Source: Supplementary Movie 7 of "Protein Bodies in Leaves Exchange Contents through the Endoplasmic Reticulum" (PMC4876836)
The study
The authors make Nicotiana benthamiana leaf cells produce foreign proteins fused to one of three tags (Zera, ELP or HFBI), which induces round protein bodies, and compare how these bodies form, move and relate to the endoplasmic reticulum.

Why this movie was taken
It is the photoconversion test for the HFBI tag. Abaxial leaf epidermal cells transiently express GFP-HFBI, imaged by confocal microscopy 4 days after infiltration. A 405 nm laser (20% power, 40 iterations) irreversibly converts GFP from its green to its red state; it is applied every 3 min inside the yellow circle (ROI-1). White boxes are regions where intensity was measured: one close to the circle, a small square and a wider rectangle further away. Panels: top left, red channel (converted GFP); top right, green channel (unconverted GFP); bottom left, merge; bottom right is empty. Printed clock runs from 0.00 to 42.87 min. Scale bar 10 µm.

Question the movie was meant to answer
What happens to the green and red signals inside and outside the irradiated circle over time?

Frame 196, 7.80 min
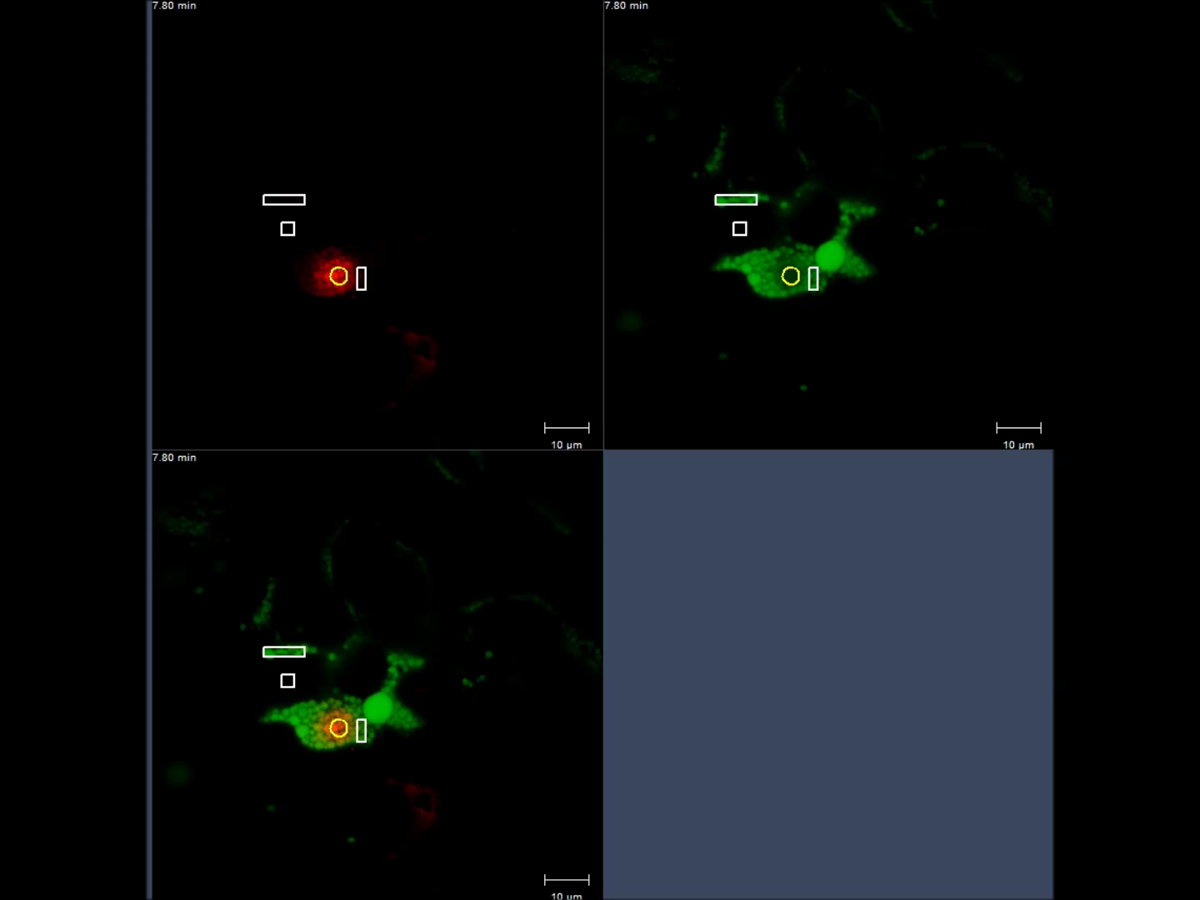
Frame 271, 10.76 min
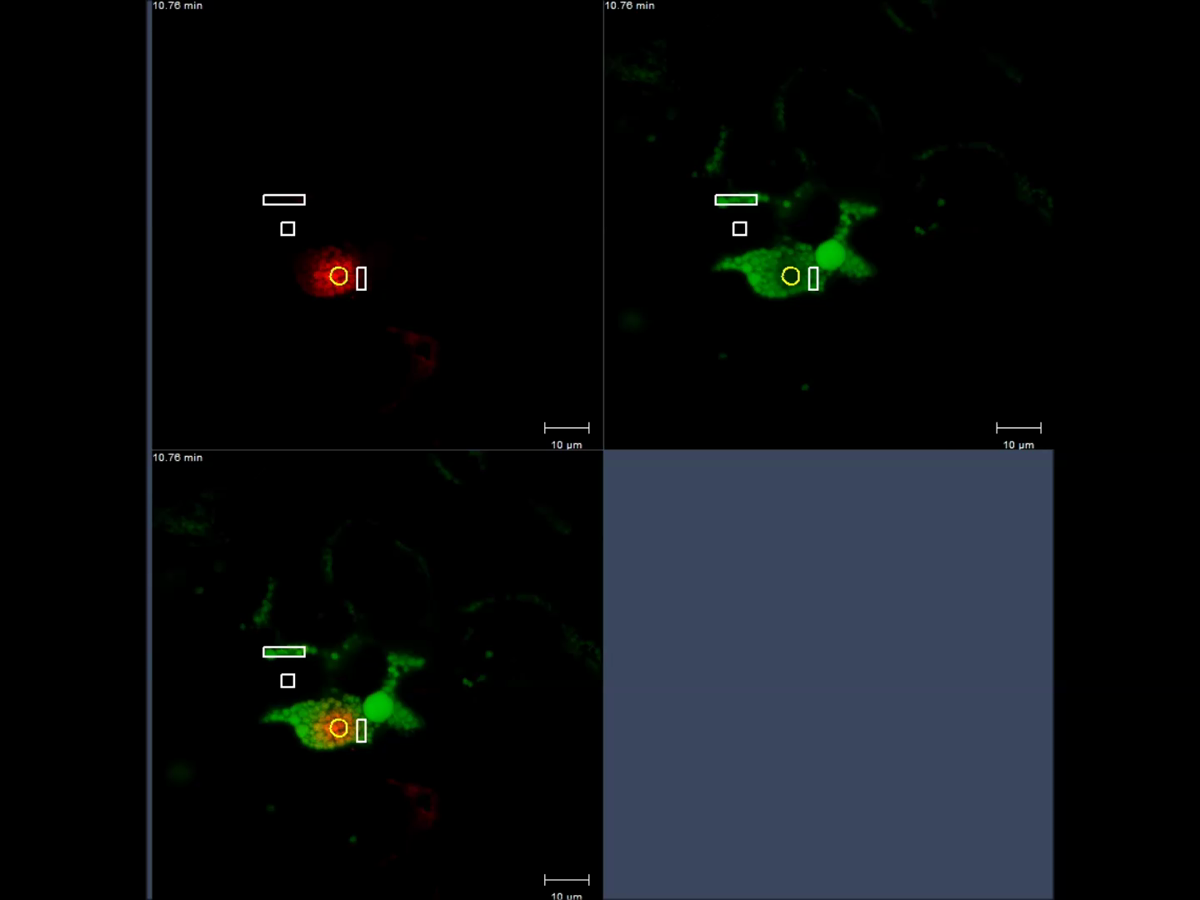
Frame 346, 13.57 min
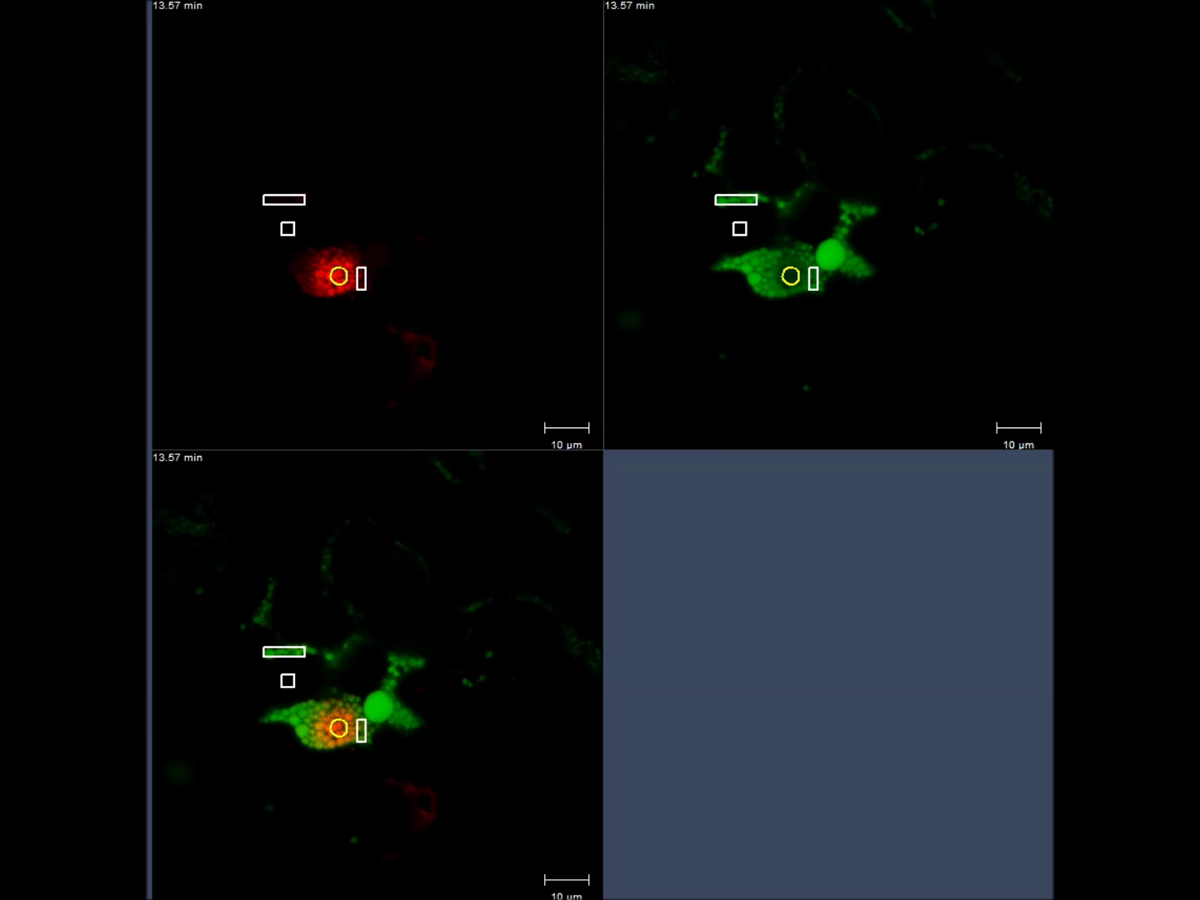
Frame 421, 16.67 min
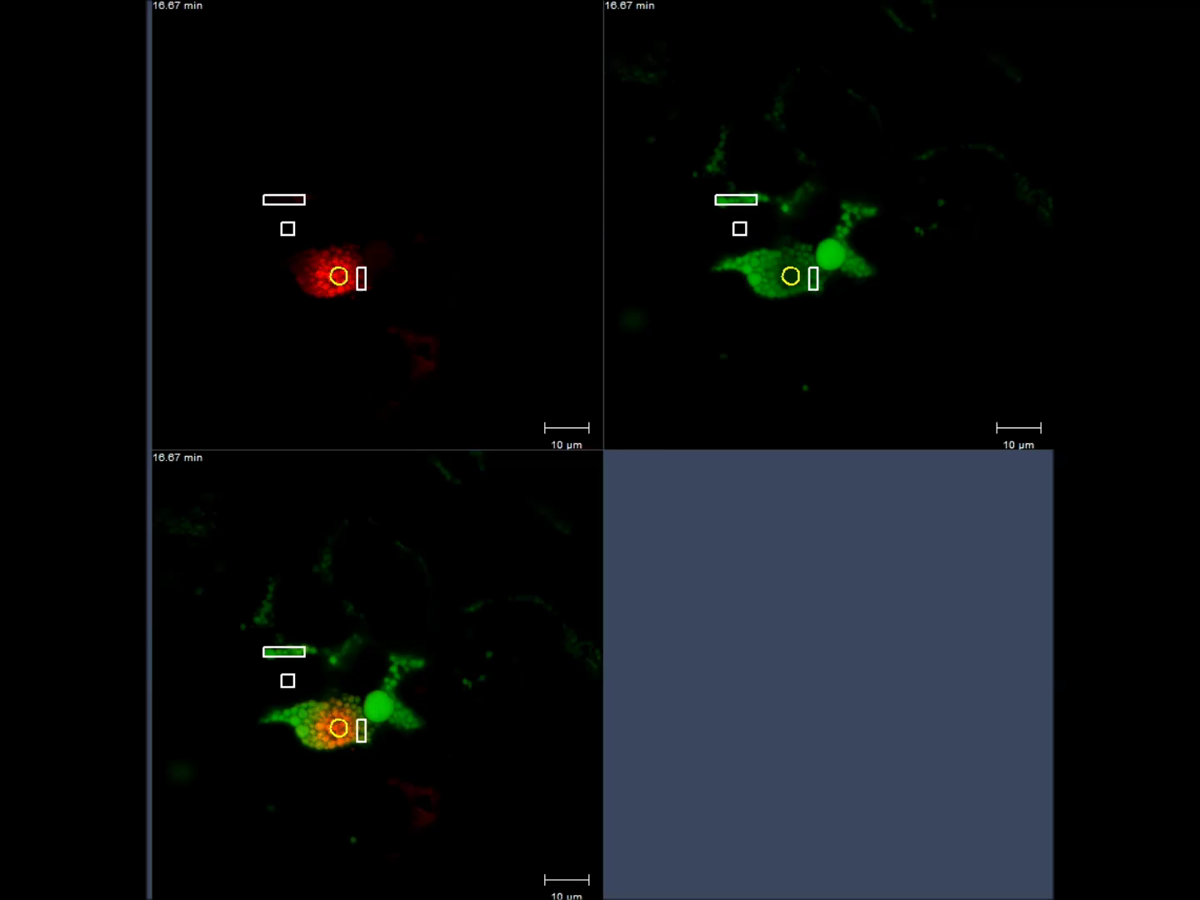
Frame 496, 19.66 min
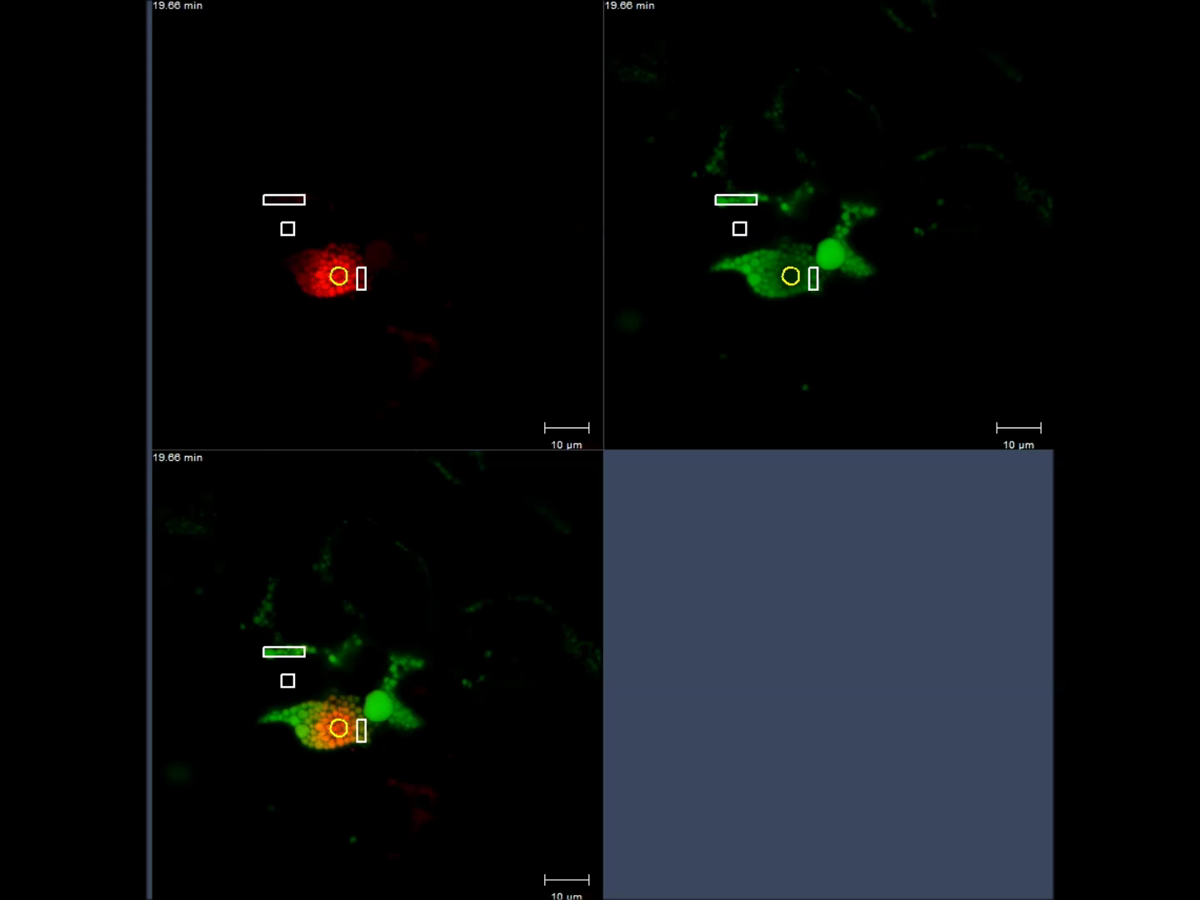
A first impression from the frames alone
Converted protein follows a connected route rather than straight-line distance. Seen: the strand about 21 µm from the circle ends brighter in converted GFP-HFBI than similarly stocked bodies about 16 µm away, while the tip of the same mass stays mostly unconverted. Inference: a steep local gradient together with a far-off gain suggests two routes, slow exchange between packed bodies and faster passage through ER that bypasses the pack. The strand may also be closer to the irradiated light cone in depth than it appears in one plane.

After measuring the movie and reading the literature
Far strand reddens with each laser pulse
In the one cell filmed, a strand of protein bodies 21 micrometres from the laser spot ends redder than some nearer bodies, which the paper already explains by a hidden chain of bodies at another depth; its red comes in jumps at the laser pulses, and the movie cannot show two transport routes.

First, what could not be tested: path length in three dimensions, fixed tissue, and a broken link. Cause is therefore inferred, and from one cell.

The ranking is there. At the end the strand 18-21 µm from the circle has a red-to-green ratio of 0.32, against 0.16 for bodies beyond the large sphere and 0.08 for the far end of the tip, both at 15-18 µm. It is clear by 24.5 min with similar green. It is weaker than first described: a fixed box in the tip equals the strand box in red by the last frames, the inner strand bodies moved into view or filled during filming, and faint red is clipped.

The explanation by a connected route is largely the authors' own. They noticed that this strand seemed unconnected and attributed its red to a chain of bodies in another focal plane. Movie 8, of the same cell, shows red bodies bridging mass and strand around a dark hollow. Nothing shows bare ER bypassing the pack. I put this geometry at about 0.7 as the reason for the ranking.

Timing adds a caution. Strand red rises at 12 of 13 pulses, with most of the gain in the first changed frame and a peak by about 38 s. Figure 5S shows steps from the first pulse. Unrelated autofluorescence does not step, so the detector is not responsible. In the ELP movie four of six regions step at 10 of 10 pulses, while an isolated body 24 µm away reddens gradually; slow arrival can thus be recognised.

The steps have two live causes. Off-target 405 nm light could convert distant bodies directly; brief green dips far from the target occur with all three tags. But measurements also go against this: Zera bodies at 12-18 µm dimmed by about 14-27% in green with almost no red gain, whereas the HFBI strand dimmed by only 1.5% yet gained red; and steps in the sphere grew although its green fell. Fast lumenal exchange fits these better, but microscopes and doses differ, and the fall after each step must then be fading. I give fast exchange 0.5 and direct light 0.3.

Two routes of different speed remain possible (0.1) but unsupported: tip and bodies beyond the sphere step too. Uneven spread through better connected ER is known in animal cells. A pulse in fixed tissue, then a single pulse in living tissue with fast z-stacks, would separate light from movement. The finding is mainly in the source paper; only the ranking and step timing are added.

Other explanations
1. Two routes: slow through packed bodies, faster through ER bypassing them. For: strand leads nearer bodies early; fast exchange is compatible with the steps. Against: visible link is a chain of bodies; the tip has caught up with the strand box by the end; tip and bodies beyond the sphere step as well (10 of 13 and 9-10 of 13). About 0.1.
2. Direct off-target conversion. For: steps within one acquisition, present from pulse 1 in raw ROI-4; brief green dips at distance in HFBI, ELP and Zera movies, in Zera even though its contents exchange slowly. Against: Zera dips came with almost no red; bright unconnected bodies in ELP show no steps; sphere steps grow with time (2.5 to 20.7, rank correlation with level 0.99) while its green falls, which constant light on local green does not predict; a strand in the focal plane should lie outside the cone. About 0.3.
3. Fast lumenal exchange. For: points against rival 2; the further rise to about 38 s; fast ER and cytosolic spread with the same method. Against: most of the step is in the first changed frame; the strand then falls while the circle is still brighter, perhaps because red fades during imaging (fall of 15-24% per interval at all distances), though clipping and saturation affect those values. About 0.5.
4. Glare: empty nearer box stays at 0. 0.05.
5. Detector change at the pulse: autofluorescence does not step. Rejected.
6. Refocusing: explains part of the inner strand bodies only, not the steady box.

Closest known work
PMC4876836 (source, opened): nearest. Same strand and same connected-chain explanation. Left as new: only the ranking in one cell and the timing analysis.
PMC4493561 (opened): same GFP conversion, spread through ER and cytosol; no protein bodies, no route test.
PMC10432226 (opened in passages): photoactivated ER membrane protein spreads unevenly to better connected regions in COS7 cells; same principle, different cell, protein and 3.5-6 µm range.
PMC3659085 (opened for FRAP passages): HFBI and ELP bodies in tobacco; nothing on route found.
PMC5425386 (not opened): review of leaf protein bodies.

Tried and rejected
Compression as cause of steps: rejected by shifted-time null and Figure 5S. Detector change: rejected by autofluorescence. Glare: rejected by the empty box. Unequal in-plane green: rejected. Multiplicative re-brightening of existing red: not favoured, since raw ROI-4 steps are present at the first pulse and nearly even. Refocus: found for inner strand bodies. My first claim that steps plus falls point to direct conversion: weakened by Zera and by sphere steps growing. Movie 10 is a limited control (different microscope, single lower dose).

